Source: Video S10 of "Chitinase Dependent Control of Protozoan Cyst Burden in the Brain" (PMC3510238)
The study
The authors study how mouse macrophages respond to the cyst stage of the parasite Toxoplasma gondii, which persists in the brain during chronic infection, and test the role of a macrophage enzyme, acidic mammalian chitinase (AMCase), in that response.

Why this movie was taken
It is the wild-type condition, paired with a separate movie using AMCase-null macrophages. Bone marrow-derived macrophages from wild-type mice are labelled with CellTracker green (green). Cysts of the Me49-RFP strain, purified from the brains of infected mice, contain red fluorescent parasites (red). No polarizing treatment is stated for this movie. Single panel, live imaging in a 96-well plate at 37°C and 5% CO2. The caption gives a 16 h recording with an image every 10 min, but this file has only 30 frames, so the real time per frame is uncertain. No clock or scale bar is visible in the frames supplied.

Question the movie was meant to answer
How do wild-type macrophages and the cyst behave over time when cultured together, and what, if anything, changes in the red and green signals?

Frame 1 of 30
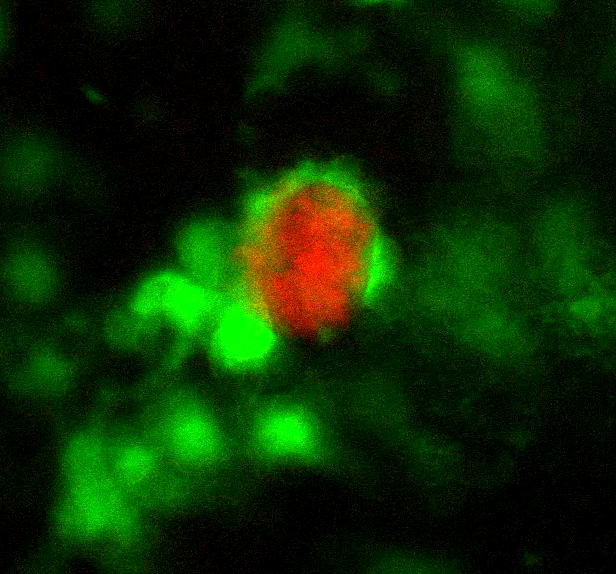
Bone marrow-derived macrophages have already made contact with a Toxoplasma cyst many times the size of a normal phagocytic meal. The cyst is a store of slow-growing bradyzoites, which carry the RFP, packed inside a glycan-rich wall derived from the modified vacuole of its former host cell. Other work shows that this wall binds lectins that recognize N-acetylglucosamine sugars and that chitinase treatment degrades it and releases bradyzoites, yet the parasite has no known chitin synthase, so the enzyme's real target may be a chitin-like glycan rather than chitin [PMC7056803]. AMCase cleaves chitin, and the experiment asks whether macrophages that have the enzyme can attack a target too large to swallow easily, by breaching its wall and exposing the parasites.

At this point the cyst looks intact: RFP fills one compact oval with a lumpy texture, as expected of many packed bradyzoites, and no separate RFP-positive parasites are visible outside it. One rounded, strongly CellTracker-labelled macrophage presses against the cyst's lower end, others cluster beside it, and a thinner, ragged layer of macrophage cytoplasm caps the far end and lies along one flank. Where the two labels mix at the edge, macrophages probably lie over or under the cyst; a single optical view cannot show uptake. Coverage is incomplete, so this looks like attachment and early spreading. The blurred macrophages around it are mostly at other depths and form a pool of possible recruits.

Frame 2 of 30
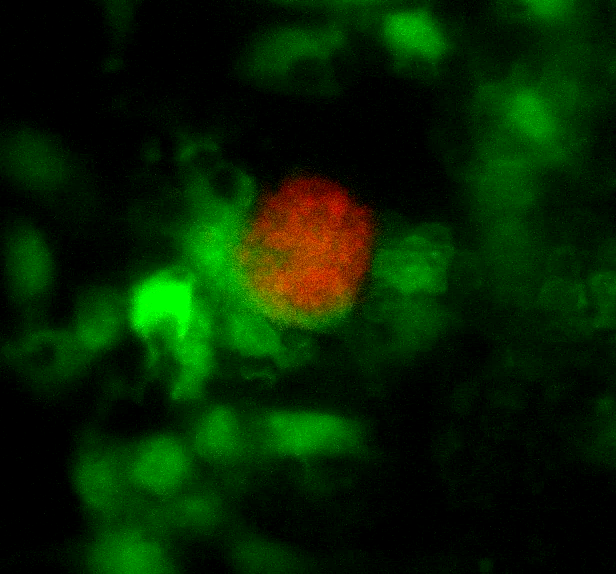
The macrophages are reworking their grip on the cyst rather than steadily closing around it. The ragged cytoplasm that capped the far end is gone from this view, while a broad macrophage mass now lies along one flank and a thin labelled rim curves under the lower end. On the opposite flank, the narrow strip has given way to a flatter cell with a ruffled edge. This fits actin-driven probing, in which macrophages extend and retract membrane over a target too big to engulf, though a focus shift or cyst rotation could explain part of it.

The rounded macrophage at the lower end is no longer there; it may have moved off or spread into the dimmer cytoplasm now in its place. A nearby strongly labelled cell is notched, with trailing processes, suggesting active movement.

The cyst looks rounder but compact, with no separate RFP-positive parasites outside it, so there is no sign of a breach. Slightly weaker RFP alone does not show parasite loss.

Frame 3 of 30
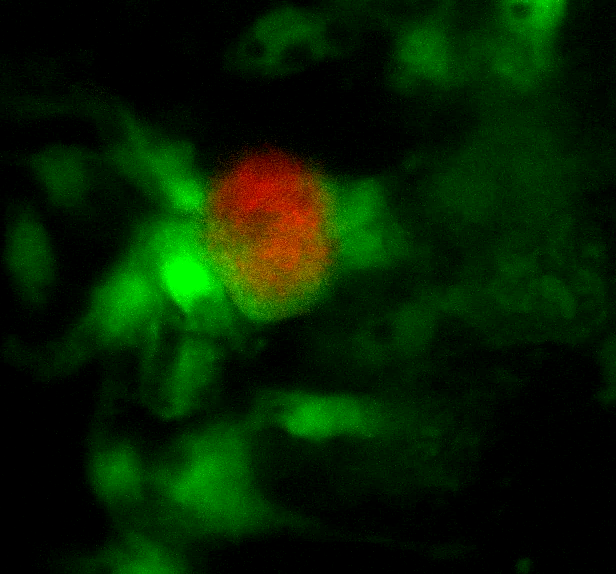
The macrophages are gathering more tightly on one flank of the cyst, and cyst and cells are drawing together. The cyst has shifted toward that cluster by more than the background cells have moved, so this is not just stage drift. Attached macrophages probably tug it by actomyosin traction, although a loosely held cyst could also roll or be nudged. The strongly labelled macrophage has lost its notched shape, rounded up and moved in close to the wall. Above it, an elongated cell touches the cyst with its brighter end and trails a long tail, as a migrating macrophage would. The cell on the opposite flank has stayed alongside the displaced cyst, which suggests firm attachment.

CellTracker signal now mixes with RFP over more of the cyst's lower half, consistent with cytoplasm spreading over or under it. The dimmer RFP patch in the middle could be overlying cytoplasm, uneven packing or focus. No RFP-positive parasites appear outside, so a breach is still not evident.

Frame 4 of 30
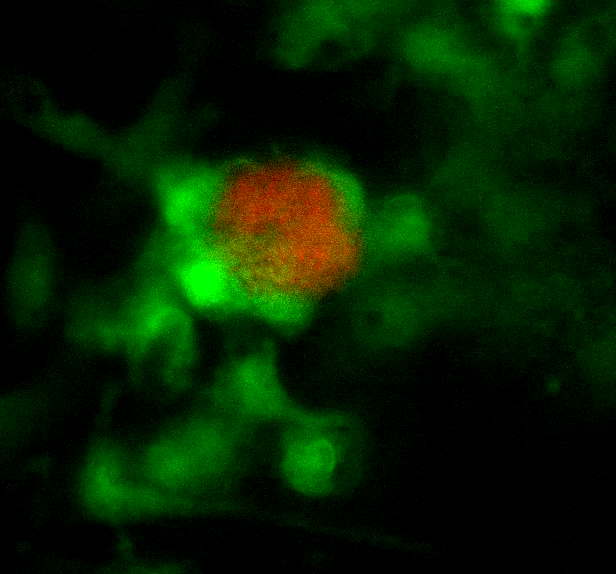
The macrophages now hold the cyst from several sides, moving from one-sided clustering toward a partial cup. The tailed cell has a thickened, brighter front against the wall with long processes behind, and it almost merges with the strongly labelled macrophage below. A thick cytoplasmic lobe underlies the lower end, and a new crescent hugs the upper shoulder on the opposite side. This probably reflects actin-driven spreading by several cells sharing one oversized target, though a single view cannot show whether the cup is closed.

The cyst has shifted back away from the cluster, and the strongly labelled macrophage moved with it. This supports firm attachment but weakens my earlier idea of a steady pull toward that flank. The cell on the opposite flank is more compact and less broadly attached. Below, a macrophage points a short process toward the cyst, possibly a recruit.

RFP is duller and more mixed with CellTracker, and the cyst rounder, which overlying cytoplasm, rotation or focus could explain. No parasites are visible outside.

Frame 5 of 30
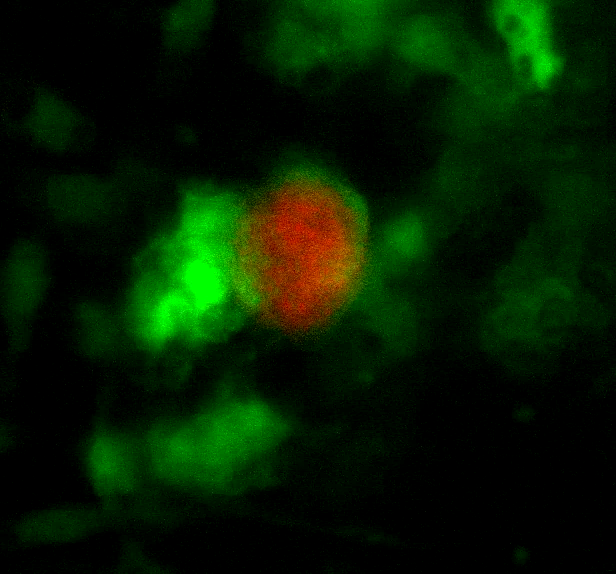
The macrophages have let go of part of the cyst, so the partial cup was not a step toward steady closure. The lobe beneath the lower end is gone, leaving that pole largely bare, while the cells on the clustered flank have drawn into one compact, irregular mass and the tailed cell's long processes are no longer visible. This probably reflects retraction and regrouping after a spreading attempt, though focus may hide thin cytoplasm.

The cyst has shifted downward and slightly away from the cluster while the strongly labelled macrophage stayed put, which weakens my reading that this cell was firmly attached. A thin CellTracker-labelled rim still follows the upper shoulder, and mixed signal along the clustered flank suggests that some cytoplasm overlaps the cyst.

The possible recruit below no longer points a process at the cyst. RFP is clearer again and still compact, so the earlier dulling was probably overlap or focus rather than parasite loss, and no breach is visible.

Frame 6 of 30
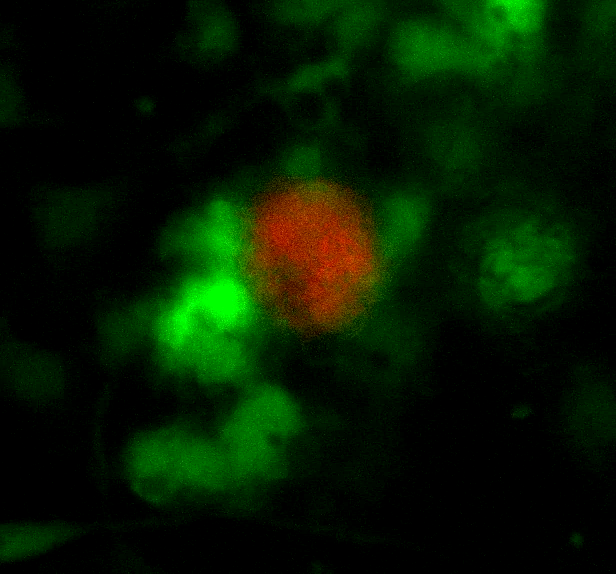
The macrophages are rearranging around the cyst while keeping loose contact with it. The compact mass on the clustered flank has opened into an upper lobe along the wall and a lower, strongly labelled group. The brightest cell has shifted toward the cyst's lower shoulder, so it is still engaging the target despite the earlier separation. On the opposite flank, the small macrophage has broadened against the wall.

The rim over the upper shoulder is gone and less CellTracker signal overlaps the clustered flank, leaving a small rounded profile near the top. Thin cytoplasm has probably retracted, or slipped out of focus, so contact is still probing rather than engulfment.

Below, a rounded macrophage lobe has come closer to the cyst, which revives the idea that it is a recruit. It contains a dark spot, perhaps a vacuole.

RFP has a dim patch at the lower side nearest the cluster, but the cyst outline is unbroken and no parasites lie outside. Uneven packing, rotation or focus could explain it; it bears watching.

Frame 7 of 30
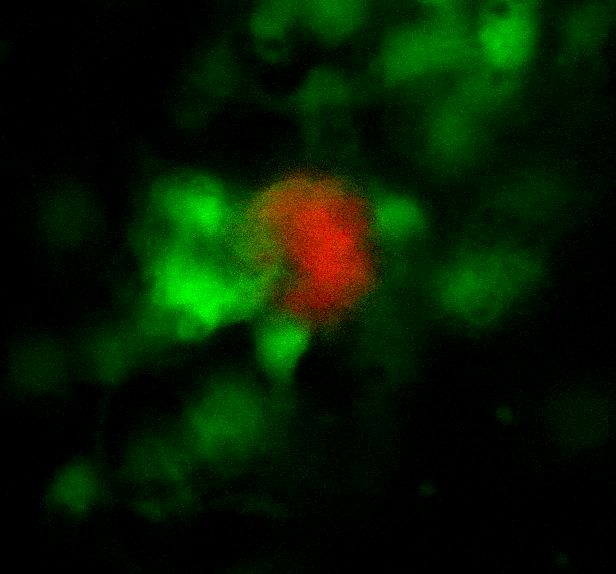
The macrophages have renewed their attack on the clustered flank, and the cyst has lost its even, round RFP profile there for the first time. A broad arm from the strongly labelled group reaches the lower flank, where the dim patch was last seen. RFP now has a notch at that spot, with a zone of mixed RFP and CellTracker signal above it and a brighter, irregular core on the far side.

The macrophages may be pressing into the wall or beginning to open it, locally displacing bradyzoites. Cytoplasm lying over or under an intact cyst, or cyst rotation with a focus change, could look similar. A faint RFP patch in the mixed zone could be parasite material entering a macrophage, but no distinct parasite is resolved, so a breach is suspected rather than shown.

A wedge-shaped macrophage now meets the lower pole with its broad end, its tail pointing away, as a migrating cell would. It may be the recruit from below, though its path was not captured. The opposite-flank cell is more compact but remains beside the cyst.

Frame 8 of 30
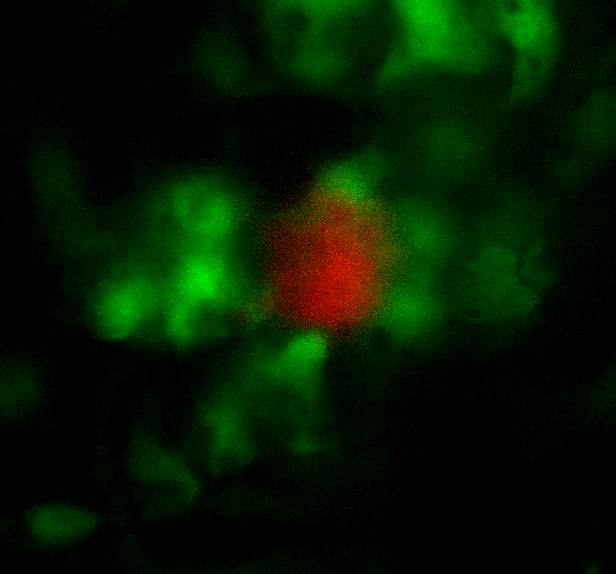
The macrophages on the clustered flank have pulled back, and contact has shifted to the cyst's other sides. The arm that pressed into the lower flank is reduced to a faint wisp, its parent mass has separated into distinct lobes, and a gap has opened along the wall. A macrophage now caps the upper pole, while a broader band of cytoplasm lines the opposite flank. The wedge-shaped cell still meets the lower pole with its bright end as the cyst shifts, suggesting real attachment. The cyst is probably being shared by cells that attach and withdraw in turn.

With the arm gone, the notch in the RFP has filled, so at least part of last frame's indentation was overlap, reversible pressing or rotation. The cyst has not simply recovered, however. RFP is weaker and its edge more ragged toward the vacated flank, and a faint RFP-positive tongue runs out from the main mass toward the wisp of the withdrawing macrophage. Total RFP, nearly constant since frame 2, is down by about 13%. This could be the start of a leak or of material being pulled away with the retreating arm, but the cyst edge is also blurrier, so focus could contribute and no single parasite is resolved.

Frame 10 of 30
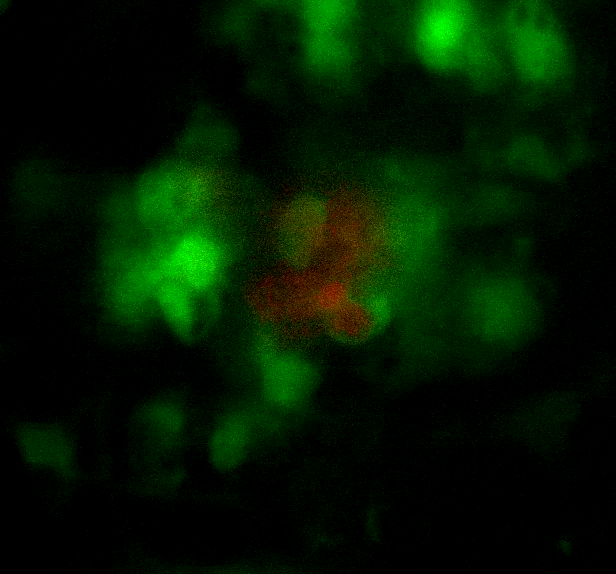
The cyst now appears to be coming apart, with macrophages dividing its contents among them. The compact RFP mass first became squared and uneven, with mixed RFP and CellTracker signal along the side facing the opposite-flank cells. It then split into a dim band, a small brighter spot and separate rounded bodies. One RFP-positive body at the lower shoulder sits in a curved CellTracker-labelled rim, as expected if a macrophage is engulfing it, and a rounded mixed profile occupies the upper part.

A breached wall would let macrophages take up the contents in manageable pieces, and AMCase could be weakening it, though this movie alone cannot show that. RFP is also much dimmer, perhaps from dispersal, parasite damage or focus. Macrophages overlying a still-intact cyst could mimic some of this partitioning, so persistence matters.

Faint RFP in the upper lobe of the detached cluster may be carried-off material. The wedge-shaped cell first pointed a tip at the lower pole, then became more compact, leaving a thin process toward it.

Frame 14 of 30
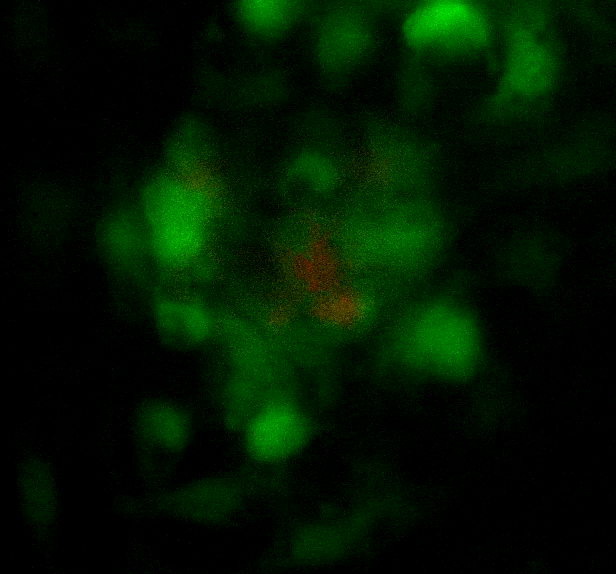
The cyst's breakup has persisted, so a macrophage simply covering an intact cyst now looks unlikely. Its RFP thinned into a broken strand, then into a small, jagged remnant, while dim macrophage cytoplasm spread into much of the space it had occupied. Total RFP fell by more than half over these four frames, most steeply at first.

The RFP-positive body at the lower shoulder has stayed with the opposite-flank macrophages and mixes increasingly with CellTracker, as expected of engulfed material. Those cells also carried broader mixed signal, which has now faded to small patches. The faint RFP in the detached cluster's upper lobe has persisted too, strengthening the idea that it was carried off. Several macrophages are probably taking up parasites or debris piecemeal and perhaps digesting them. Bleaching probably explains little of the RFP loss: in the paired AMCase-null recording, also 30 frames long, a cyst that stays compact keeps about four-fifths of its RFP, if both were imaged alike. Dispersal out of focus, release of RFP from damaged parasites and degradation all remain possible.

The wedge-shaped cell briefly touched an RFP patch, then withdrew and rounded up, leaving that patch behind. Beyond the opposite flank, another macrophage has moved closer, possibly a new recruit.

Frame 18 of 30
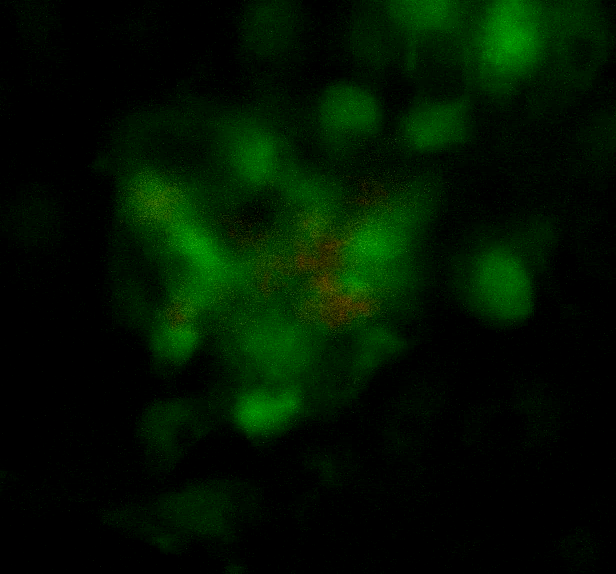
Macrophages are converging on the broken cyst and forming a looser, multicellular aggregate around its remains. Several cells beyond the upper pole have come steadily inward, one reaching the aggregate's edge, while the central RFP barely moves, so this looks like recruitment rather than drift. Released parasite material or signals from engaged macrophages probably draw them. The detached cluster has stretched into an arm reaching back toward the center, and the wedge-shaped cell has spread against the lower edge. The suspected recruit beyond the opposite flank has moved away, so that reading was probably wrong.

The RFP remnant has been rearranged more than cleared: it loosened, then became a patchy chain joined to the lower-shoulder body. The RFP in the cluster's upper lobe travels with that lobe and mixes with CellTracker, strengthening the case for uptake. A second small patch stays with the cluster's lower cell. Slow digestion is plausible, but these frames cannot show whether the parasites are dead.

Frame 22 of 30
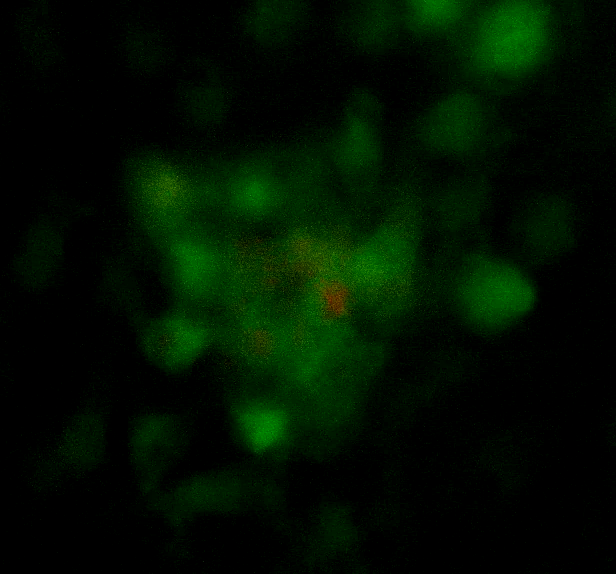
The macrophages are packing into a more continuous aggregate and continuing to disperse the cyst's contents, although some material resists clearance. The patchy RFP chain has broken up: its central part has faded into a diffuse zone mixed with CellTracker, while small RFP specks have appeared within the macrophage mass below. Uptake of fragments by several cells would explain this, though overlap and focus also contribute.

The lower-shoulder body instead condensed into a bright, rounded RFP spot, held its place, then moved inward and became irregular, probably as neighboring cells handled it. Its clear RFP, with little CellTracker mixing, weakens my earlier reading of progressive engulfment; it may be a residual parasite clump that has not been degraded.

The detached cluster's arm has shortened and rounded up, but its upper lobe keeps its RFP, consistent with retained cargo. Beyond the upper pole, one macrophage elongated toward the aggregate and moved closer, supporting continued recruitment.

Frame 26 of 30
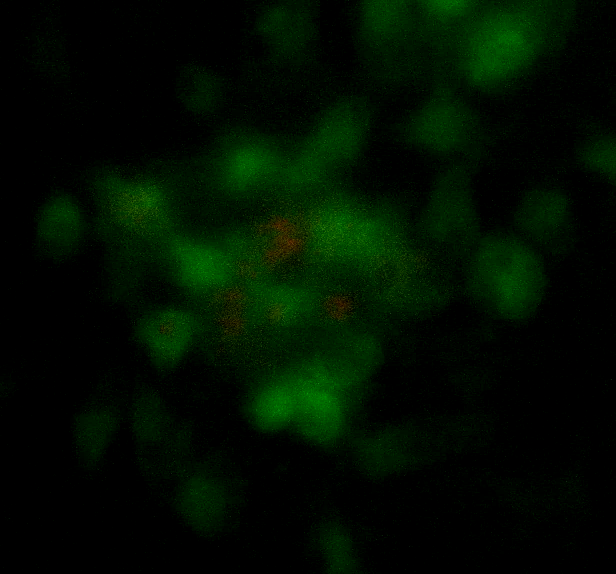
The macrophages keep handling the cyst's contents as several separate parcels, and clearance is still incomplete. Central RFP sharpened from a diffuse zone into a streak, then a compact, irregular patch, so my earlier report that it had faded partly reflected focus or overlap. The small deposits in the mass below briefly formed a larger wedge, then appeared as separate dim patches, probably as cells shifted or pulled the material apart.

The detached cluster's lower cell gives some of the best evidence of uptake: at frame 24 its CellTracker-labelled cytoplasm formed a ring around a dark space with faint RFP, and RFP remains inside the cell. This fits parasite material in a vacuole that excludes the cytoplasmic dye. The upper lobe has shifted outward with its RFP, again consistent with carried cargo.

The resistant lower-shoulder clump dimmed at frame 23, was bright again one frame later, then became smaller and much dimmer in this frame. Since its first dip reversed, this second one cannot yet be called digestion. The elongated recruit beyond the upper pole has joined the aggregate's edge, although gaps between the cells have reopened.

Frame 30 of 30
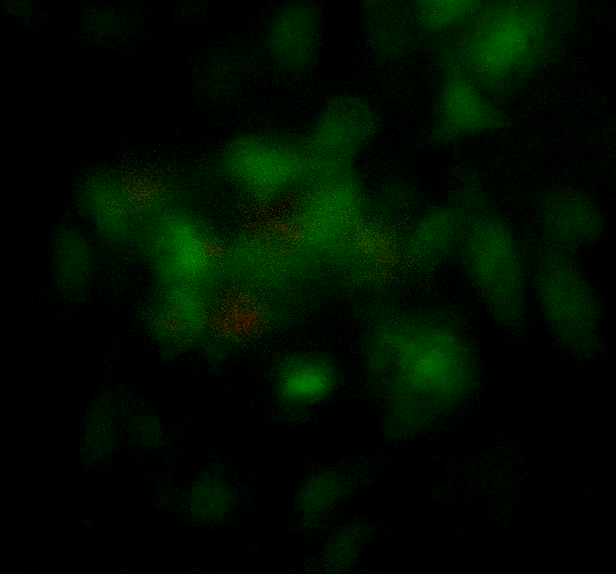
The macrophages finish the recording with the cyst dismantled but its contents not fully cleared. The central RFP patch held together through frame 28 and then spread into a diffuse zone under macrophage cytoplasm, as expected if cells are pulling that material apart. In the last frame every RFP deposit dimmed together, and total RFP dropped by about 40% in one step; that simultaneous fall is more likely a focus or exposure change than sudden degradation in several cells.

Meanwhile, a brighter RFP clump formed beside the detached cluster's lower cell as smaller patches merged, so material is being gathered as well as lost. The resistant lower-shoulder clump vanished from its own place as this happened and may have been moved there, though a mixed RFP and CellTracker patch also brightened on the opposite flank. Its disappearance is therefore not evidence of digestion.

The lower cluster cell keeps a faint RFP speck, but the upper lobe's RFP now lies at its edge, which weakens my carried-cargo reading. Two macrophages below separated, and one moved outward, so engagement remains dynamic. In the companion movie, AMCase-null macrophages also cap and crowd their cyst, yet its RFP stays one compact mass to the end. That supports a need for AMCase in the breakup, but it is one cyst per genotype, and parasite killing is not shown in either.

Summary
Wild-type macrophages attack as a group a Toxoplasma cyst too large for one cell to engulf easily. Frame numbers serve as times: 30 frames span about 5 h at 10 min per frame, or 16 h if the file was thinned. In frames 1-7, macrophages attach, spread partial cups over the wall and withdraw, while RFP-labelled bradyzoites stay in one compact mass and total RFP is steady from frame 2. A notch at frame 7 fills by frame 8, so it does not establish a breach, but at frame 8 RFP falls slightly and a faint tongue extends toward the retreating cells. By frame 10 the mass has split, and by frame 14 only a jagged remnant and scattered bodies remain. From about frame 14 to 18, more macrophages move in from beyond the upper pole, and the group becomes a loose aggregate around the debris. Through frame 30, they shift, gather and probably engulf fragments. Wall weakening by AMCase, followed by piecemeal uptake, is a plausible mechanism, but neither enzyme activity nor the wall is visible. Small RFP deposits remain at the end.

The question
The movie shows wild-type macrophages engaging the cyst (frames 1-8), the compact RFP mass breaking up (frames 8-14), and cells aggregating around dispersed remnants (frames 14-30). Total RFP falls by about 90% between frames 2 and 30, although the last step, at frame 30, dims every deposit at once and is probably focus or exposure. CellTracker moves from the cyst's edge into the space the cyst occupied, while its average over the field drops by about 60%. In the companion AMCase-null movie, CellTracker fades by a similar fraction, so that dimming is probably dye loss or bleaching. There, macrophages also cap the cyst, but it stays compact and keeps about four-fifths of its RFP. Bleaching therefore cannot account for the wild-type RFP loss if imaging was alike, and attachment does not require AMCase. The pair supports a role for AMCase in breakup, with one cyst per genotype. Mixed signals suggest uptake, best supported by CellTracker rims around RFP at frames 10 and 24, but cannot prove it. Parasite death is untested.

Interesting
1. The cyst stays compact through repeated attachment and release, then breaks up within a few frames. Its wall may weaken until it fails suddenly, or the parasites may help by exiting. Spontaneous exit alone is less likely, because the study's cyst without macrophages is still intact at the end of its recording, and one with the chitinase inhibitor allosamidin still has a bounded outline. The timing is fairly certain, the cause is not. Image the wall with a lectin label every minute across many cysts, restoring AMCase to null macrophages.

2. Macrophages from beyond the upper pole approach mainly after breakup, the nearest crossing about half a cyst diameter in two frames. Released parasite material or signals from engaged macrophages may attract them. My confidence is moderate, because one suspected recruit elsewhere moved away. Track many cells around intact, mechanically opened and mock targets, with chemokine receptors blocked.

3. Some RFP clumps outlast the rest. The lower-shoulder clump disappears as another appears beside the detached cluster, hinting at transfer between macrophages. Persistence is fairly certain, but transfer is a guess and viability unknown. Photoconvert single clumps and follow them in three dimensions with lysosome and viability markers.

